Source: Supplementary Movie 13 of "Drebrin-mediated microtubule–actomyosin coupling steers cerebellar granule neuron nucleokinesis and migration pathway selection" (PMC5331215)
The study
The authors use live imaging to study how the microtubule and actomyosin cytoskeletons work together in migrating cerebellar granule neurons, using drebrin, a protein that binds f-actin and the microtubule plus-end protein EB3.

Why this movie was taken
It is one of a set comparing cells with different drebrin perturbations and their controls. Granule neurons purified from postnatal day 7 mouse cerebellum were nucleofected and filmed in culture by time-lapse microscopy. These cells overexpress EB3M, the drebrin-binding region of EB3, designed to titrate drebrin away from microtubule plus ends; the control in a separate movie is EB1M, the matching region of EB1, which cannot bind drebrin. Green: Centrin2-Venus, marking the centrosome (bright spot) and, more faintly, the cytoplasm. Red: H2B-mCherry, marking the nucleus. Single panel, 46 frames. The frame interval and scale of this movie are not given, and no clock or scale bar is visible in the two frames seen.

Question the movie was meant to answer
How do the nucleus and centrosome move, and what shape do the cells have, when EB3M is expressed?

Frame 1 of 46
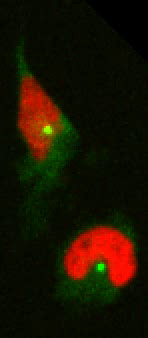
Two granule neurons are caught at the start, each with an H2B-mCherry nucleus that nearly fills its soma and a single Centrin2-Venus centrosome, from which many of the microtubules probably radiate. In normally migrating granule neurons, the centrosome advances into the proximal leading process, then the nucleus follows, in repeated two-stroke steps. Actomyosin flow and pulling in the leading process are thought to drive this, with microtubules coupling the centrosome to the nucleus and cortex. Drebrin could join the two systems by binding f-actin and EB3 on growing microtubule tips; EB3M should occupy drebrin and weaken that link, so the test is whether steps stay directed.

Neither centrosome is now clearly ahead of its nucleus. One neuron is elongated, with a tapered nucleus, a thin process at one end and broader, faint cytoplasm at the other; its centrosome overlaps the nucleus in projection, so it lies above, below or in a fold. The other is rounder, and its nucleus bends into a horseshoe around the centrosome, with cytoplasm pooled at the open side and no obvious leading process. Microtubule or actomyosin forces around the centrosome may indent this nucleus, but one frame cannot show whether EB3M is the cause. Dim cytoplasmic Venus could also miss fine processes.

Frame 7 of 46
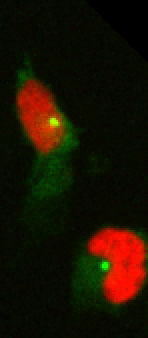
The elongated neuron makes a false start: its nucleus and centrosome travel together toward the thin process until frames 4–5, then slide back, leaving little net advance. The rounder neuron's centrosome stays almost still over the same frames, so this is not field drift. The nucleus briefly pushes a narrow lobe toward the process, set off by a waist at frames 4–5, as if squeezed or drawn into the process base. But the centrosome never leads into the process, as it would in a two-stroke step. The process spreads, shortens to a blunt stub and then regrows a fine tip, while the nucleus loses its lobe and its taper and becomes oval. Traction at that end was probably gained and then lost, although elastic recoil toward the cytoplasm at the opposite end could also explain the reversal.

In the rounder neuron, the nucleus swings by about 70 degrees around its nearly stationary centrosome, carrying the notch and cytoplasmic pool with it while one arm shortens. Microtubule motors or cortical actomyosin flow could supply the torque; in other granule neurons, loss of the nuclear motor adaptor Nesprin-2 reduces nuclear rotation (PMC11310688). Both neurons move their nuclei without sustained progress, consistent with weakened actin–microtubule coupling under EB3M, but the EB1M control is needed to attribute it.

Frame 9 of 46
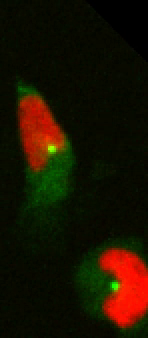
The elongated neuron abandons the thin-process end and moves back toward its broad cytoplasm. The process briefly lengthens at frame 8, then collapses to a stub by frame 9 as the nucleus and centrosome shift the opposite way. The centrosome travels farther than the nucleus, reaching a new notch on the nuclear side facing the broad cytoplasm. It could be leading a step that way or denting the nucleus as microtubules are pulled, so the broad end may be becoming the front; loss of adhesion at the thin end, followed by contraction, could also explain the retreat.

The rounder neuron, previously static, now shifts the same way, so some shared motion may be drift. The first neuron's changes relative to its own nucleus and cytoplasm cannot be drift. In the rounder cell the centrosome stays seated in a more open notch facing the cytoplasmic pool, so the two remain closely associated even without a clear leading process. Polarity looks unstable, but EB3M's role still depends on the control.

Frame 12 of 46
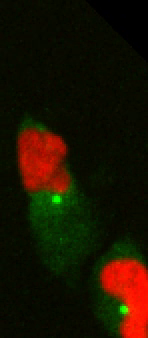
The elongated neuron commits to its broad end. Its centrosome leaves the nuclear notch by frame 10 and sits just ahead of the whole nucleus by frame 12, having travelled roughly twice as far as the nuclear centre. This supports the idea that the broad end is becoming the front, and shows that centrosome-first movement is still possible with EB3M. However, the cell advances behind a wide, faint cytoplasmic sheet, clearest at frame 11 and more evenly filled by frame 12, rather than a narrow leading process.

The nucleus shortens as its rear keeps advancing, and a lobe pushes out beside the centrosome. Dynein pulling along microtubules could draw out that lobe, while actomyosin contraction at the rear could squeeze the nucleus forward; neither is labelled.

The rounder neuron also shifts the same way, so drift may contribute. But its centrosome moves farther than the upper nuclear lobe, which broadens, so the nucleus is also being reshaped around it, though part of it has left view.

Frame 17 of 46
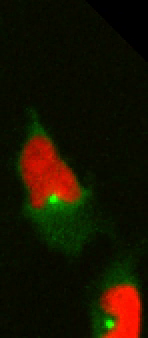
The elongated neuron's nucleus catches up with its centrosome and the step stalls. The nuclear front reaches the centrosome by frame 13, then two lobes push past on either side until the centrosome sits in a notch again by frame 17, after advancing slightly and slipping back to about its frame 12 position. Its brief lead is thus lost without further progress. Pushing from the rear against a centrosome held in place could wrap the nucleus this way, as could microtubule pulling on the nuclear surface. The front sheet widens, briefly extends at frame 15, then shrinks, suggesting unstable adhesion, while the thin process regrows at the rear, so both ends still compete.

The rounder neuron now moves away, partly sideways, while its neighbour's centrosome stays put, so this is genuine migration rather than drift. Its centrosome jumps between frames 15 and 16 and then pauses as the near nuclear lobe closes in, with cytoplasm tapering behind. The timing recalls a two-stroke step, but the centrosome stays in its side notch and the far part of the nucleus extends past it out of view, so it isn't seen to lead the nucleus. EB3M has not abolished movement here.

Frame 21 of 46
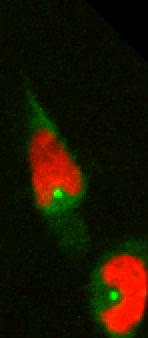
Both neurons reverse polarity again. In the elongated neuron, the front sheet narrows and fades while the thin rear process regrows into a long cone. Its nucleus rounds up until frame 19, then by frame 21 tapers toward that process, while its centrosome barely moves and stays in a deepening notch at the opposite end. Tension from the regrowing process could stretch the nucleus past a held centrosome; contraction around the soma could also narrow it. Either way, the centrosome isn't leading the new front.

The rounder neuron undoes its previous advance and returns toward its neighbour. Its nucleus and centrosome travel similar distances, far exceeding any shared drift, with the centrosome beside the nucleus in a sideways-facing notch. The former trailing cytoplasm stays roughly in place until the soma enters and rounds it, suggesting traction from an adhesive tail or elastic recoil. The earlier two-stroke-like step therefore wasn't sustained, consistent with impaired persistence under EB3M, pending the EB1M comparison.

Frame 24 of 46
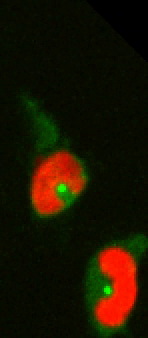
The elongated neuron's attempt to move toward its thin process fails. The process reaches its longest at frame 22, then shortens and kinks by frame 24, joined to the soma by a narrowed neck, so what I called the new front did not hold. Its nucleus loses its taper, rounds up and backs away, consistent with lost traction and released tension; actomyosin contraction at the neck could also push it back. The opposite sheet has almost vanished, so neither end now offers a strong front. The notch turns sideways and deepens as the nucleus encloses the centrosome, which moves little overall.

The rounder neuron's nucleus narrows and straightens into a bean while shifting modestly toward its neighbour. Its centrosome slides toward one nuclear lobe until frame 23, then partly back, without leading. A short, blunt process becomes distinct near that lobe, either new or a tail coming into view. With EB3M, protrusion and nuclear movement continue but remain poorly coordinated here; the control must show whether EB3M causes this.

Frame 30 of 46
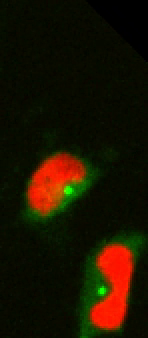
The elongated neuron withdraws its thin process almost completely: after a last brief extension at frame 26 it shortens and fades to a stub by frame 28, leaving only faint wisps by frame 30. The nucleus barely moves, so retraction does not pull the soma along. A very faint veil lingers beyond the opposite end, so neither old end offers a strong front. Meanwhile the nuclear notch opens, leaving a bean-shaped nucleus, and the centrosome shifts to its mouth as cytoplasm gathers there and forms short, pointed corners. Polarity may be resetting toward this flank, with microtubules drawing the centrosome outward, or the nucleus may simply be relaxing as tension falls.

The rounder neuron makes another reversible excursion, moving away from its neighbour until frames 27–28, then back to near its starting place. The neighbour's centrosome stays nearly still during the outward move, so drift cannot explain it. On the return, the near nuclear lobe moves at frame 28, before the centrosome at frame 29, reversing two-stroke order. The nucleus stretches and narrows at its waist beside the centrosome, perhaps tugged by cytoplasm at both ends. Movement continues under EB3M without sustained direction.

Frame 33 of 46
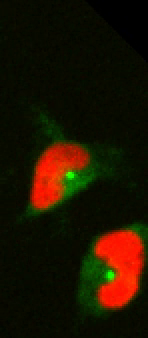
The elongated neuron becomes multipolar instead of settling on one front. A faint protrusion regrows where the thin process had just withdrawn, a second broad one spreads from the flank near the same nuclear lobe, and a fine point forms beyond the other lobe, all clearest by frame 33. Regrowth at the old site suggests that some cortical polarity or adhesion persisted there after the process collapsed. The centrosome slides about twice as far as the nuclear centre, mostly after frame 31, but along the flank into a reforming notch rather than outward. This weakens my idea that polarity was resetting toward that flank. Microtubules may be pulled from several cortical sites at once, or the nucleus may be bending around the centrosome.

The rounder neuron's trailing cytoplasm thins away while its rear nuclear lobe advances farther than its front lobe, so the nucleus shortens and its waist thickens. This fits the earlier suggestion that opposing tension was stretching it, although rear contraction could also compact it. Its centrosome stays in the notch and travels about as far as the nucleus, without leading. Both cells shift the same way, so some of this movement may be drift; the shape changes are not.

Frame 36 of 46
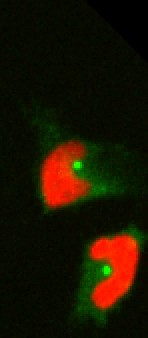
The elongated neuron consolidates its flank protrusion into one broad, faint sheet, which fans out by frame 35. The protrusion at the old process site also lengthens until then and is broader by frame 36, while the fine point at the opposite end holds until frame 35 and shortens only afterward. The cell therefore strengthens the flank without giving up its other front, reviving the idea of polarity shifting there only in part. The centrosome edges toward the sheet by frame 35, then slips back and along the flank as a pointed nuclear lobe extends past it into the sheet. It is therefore not leading. Sheet traction or rear contraction may push nuclear material around a held centrosome.

The rounder neuron deforms its nucleus more than it moves it. The far arm narrows, and a second cleft appears in the near lobe at frame 35, away from the centrosome, so centrosomal pulling alone seems insufficient; cortical actomyosin could be pinching there. A tail shoots out beyond the far arm at frame 35, then shortens by frame 36. The two nuclei shift in opposing directions, so drift cannot explain both. Forces remain active under EB3M, but still produce little directed progress.

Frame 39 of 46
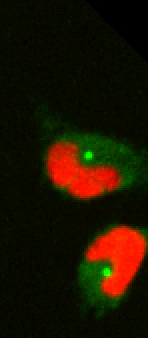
The elongated neuron swings its nucleus into the flank sheet, so that flank now acts as the front. The lobe beside the sheet lengthens at every frame, while the opposite rear corner draws in and rounds off. The notch turns away from the neighbour. The centrosome advances too, but less than the lobe tip, and remains between the arms. Cytoplasm gathers around it as the other protrusion thins. Sheet traction plus rear contraction could drive this. New clefts divide the nucleus's outer side, away from the centrosome; cortical actomyosin may be pinching there, or a flexible nucleus may be buckling.

The rounder neuron's nucleus slides away from its cytoplasmic pool while its centrosome barely moves. The far arm shortens, leaving the centrosome beside its tip, and the second cleft shallows to a step in the near arm, so that pinch has eased. The pool spreads raggedly at frame 38, then starts to draw in by frame 39, with ragged points left at its edge. Nuclear movement without centrosome lead thus recurs in both EB3M cells.

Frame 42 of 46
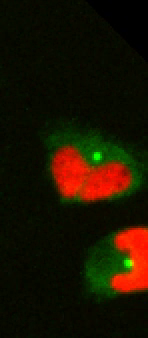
The rounder neuron resumes moving away from its cytoplasmic pool, now with its centrosome in tow. The nuclear arm nearer its neighbour draws in farthest, the far arm least, and the centrosome moves intermediately, fastest from frame 40 to 41, when it overlaps the nuclear edge. The near arm's tip is creased off at frame 40, where the earlier cleft lay, then smooths as it is drawn in. The nucleus becomes a C around the centrosome. With the centrosome on the trailing side and the pool's outer edge lagging, traction at the unseen front or microtubules tethering the centrosome to the nucleus could drag it forward. The nuclear front leaves view, so total advance cannot be measured.

The elongated neuron's leading lobe advances about twice as far as its rear margin, but into a shrinking front: the flank sheet thins to a faint rim by frame 42, so the nucleus is filling the sheet faster than the sheet extends. The opposite protrusion shortens into a blunt rim too. The centrosome keeps pace without leading. The nucleus resolves into two lobes along a crease from outer side to notch, and another cleft smooths out, favouring folding of a flexible nucleus, though pinching remains possible. The cells' unequal travel exceeds any shared drift.

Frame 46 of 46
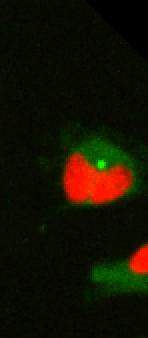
The elongated neuron stalls between two fading fronts. The flank sheet stays a faint rim and the lobe beside it stops advancing. At the opposite side, the remnant of the other protrusion dwindles by frame 44 to a patch almost cut off from the soma, then largely fades, while the nuclear lobe next to it draws in. The nucleus therefore compacts into a heart mainly from the rear, with its centrosome almost still at the notch mouth and cytoplasm domed over it. At frame 46 the flank lobe reaches out slightly again and the centrosome shifts the same way. Lost adhesion plus cortical contraction could withdraw the rear; the persistent crease favours stable nuclear folding.

The rounder neuron keeps moving away until only its two arm tips remain in view at frame 44. The near arm then swings partly back into view at frame 45 while the far arm leaves, so the nucleus probably turns. The cytoplasmic pool narrows into a thick, blunt tail whose tip hardly moves, suggesting that rear adhesion resists traction from an unseen front.

Across the movie, both EB3M neurons move, but the centrosome rarely leads, nuclei fold around it, and no leading process lasts. This fits weakened drebrin–EB3 coupling, although two cells alone cannot establish cause.

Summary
In normal granule neuron migration, the centrosome enters the leading process and the nucleus follows (PMC4289176). Drebrin is thought to help by linking f-actin to EB3 on microtubule tips, a link EB3M should weaken. Here both EB3M neurons keep moving and changing shape but rarely in that order.

The elongated neuron makes a false start toward its thin process (frames 1–7), then reverses, and its centrosome moves just ahead of the nucleus into a broad sheet (frames 9–12). The nucleus catches up and wraps around it by frame 17. The thin process regrows, peaks at frame 22 and is reduced to wisps by frame 30. A fainter protrusion then returns at the same site while a sheet spreads from the flank (frames 31–36). The nucleus swings into the flank sheet, which thins to a rim by frame 42; the other protrusion fades by frame 46.

The rounder neuron rotates its nucleus around a nearly stationary centrosome (frames 1–7), makes reversible excursions (frames 12–30), and finally moves largely out of view, trailing a thick tail (frames 40–46). Unlabelled actomyosin contraction, microtubule pulling and changing adhesion could all contribute.

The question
The movie largely shows how these cells move, but not why. Under EB3M, nucleus and centrosome stay close and move, but the centrosome is clearly ahead of the nucleus only around frames 11–14, in one neuron. The jump at frames 15–16 in the other cannot be called a lead, because its nuclear front is out of view. More often the nucleus moves with, around or past the centrosome (frames 17–21, 28–29, 36–39). The cells are short, with broad sheets or transient processes, and sometimes multipolar (frame 33); nuclei are notched or lobed (frames 24, 36, 46).

The EB1M movie looks different: two neurons with smooth oval or teardrop nuclei keep long, thin processes, and one tracked nucleus ends up displaced by about 0.7 of its path length, against about 0.4 for the elongated EB3M neuron. That EB1M cell's centrosome nevertheless overlaps its nucleus through most of the movie, so overlap alone does not mark a defect; a lasting process and persistence separate the cells better. In a luciferase-shRNA control, the centrosome is ahead in about 20 of 46 frames. Drebrin-silenced cells resemble EB3M, with short processes and back-and-forth movement, which supports a drebrin-dependent effect. One movie per condition cannot establish how general it is. This movie has no clock or scale; sibling movies run at about 2 minutes per frame, which would make it roughly 90 minutes if acquired alike.

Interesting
First, the centrosome repeatedly sits in a nuclear notch, already present at frame 1 and deep at frame 24. A similar notch appears in the drebrin-silenced cell but not in the EB1M or luciferase cells seen, so it may go with drebrin loss. Microtubule pulling may indent a soft nucleus; in granule neurons, losing Nesprin-2 weakens nucleus–centrosome coupling and reduces nuclear rotation (PMC11310688). I am confident of the association, not the cause. Test it by imaging microtubules and the nuclear envelope in 3D, then inhibiting dynein or disrupting LINC complexes, alongside EB1M.

Second, clefts form away from the centrosome: one in the rounder neuron eases and is gone within several frames (frames 35–42), while a crease in the other nucleus persists from about frame 39 to 46. Actomyosin may pinch the nucleus, or it may simply fold. The clefts are clear, but their depth and origin are not. Image lamin with f-actin or myosin II, and add blebbistatin.

Third, the thin process retracts without pulling the soma along (frames 24–30), and a protrusion then returns at its old site (frames 31–36). Protrusion and nuclear movement may be uncoupled, while the cortex keeps some memory of the site or residual adhesion there. I am moderately sure, because dim Venus could hide fine processes. Use a membrane marker, adhesion reporter and laser cutting of the process to measure recoil.

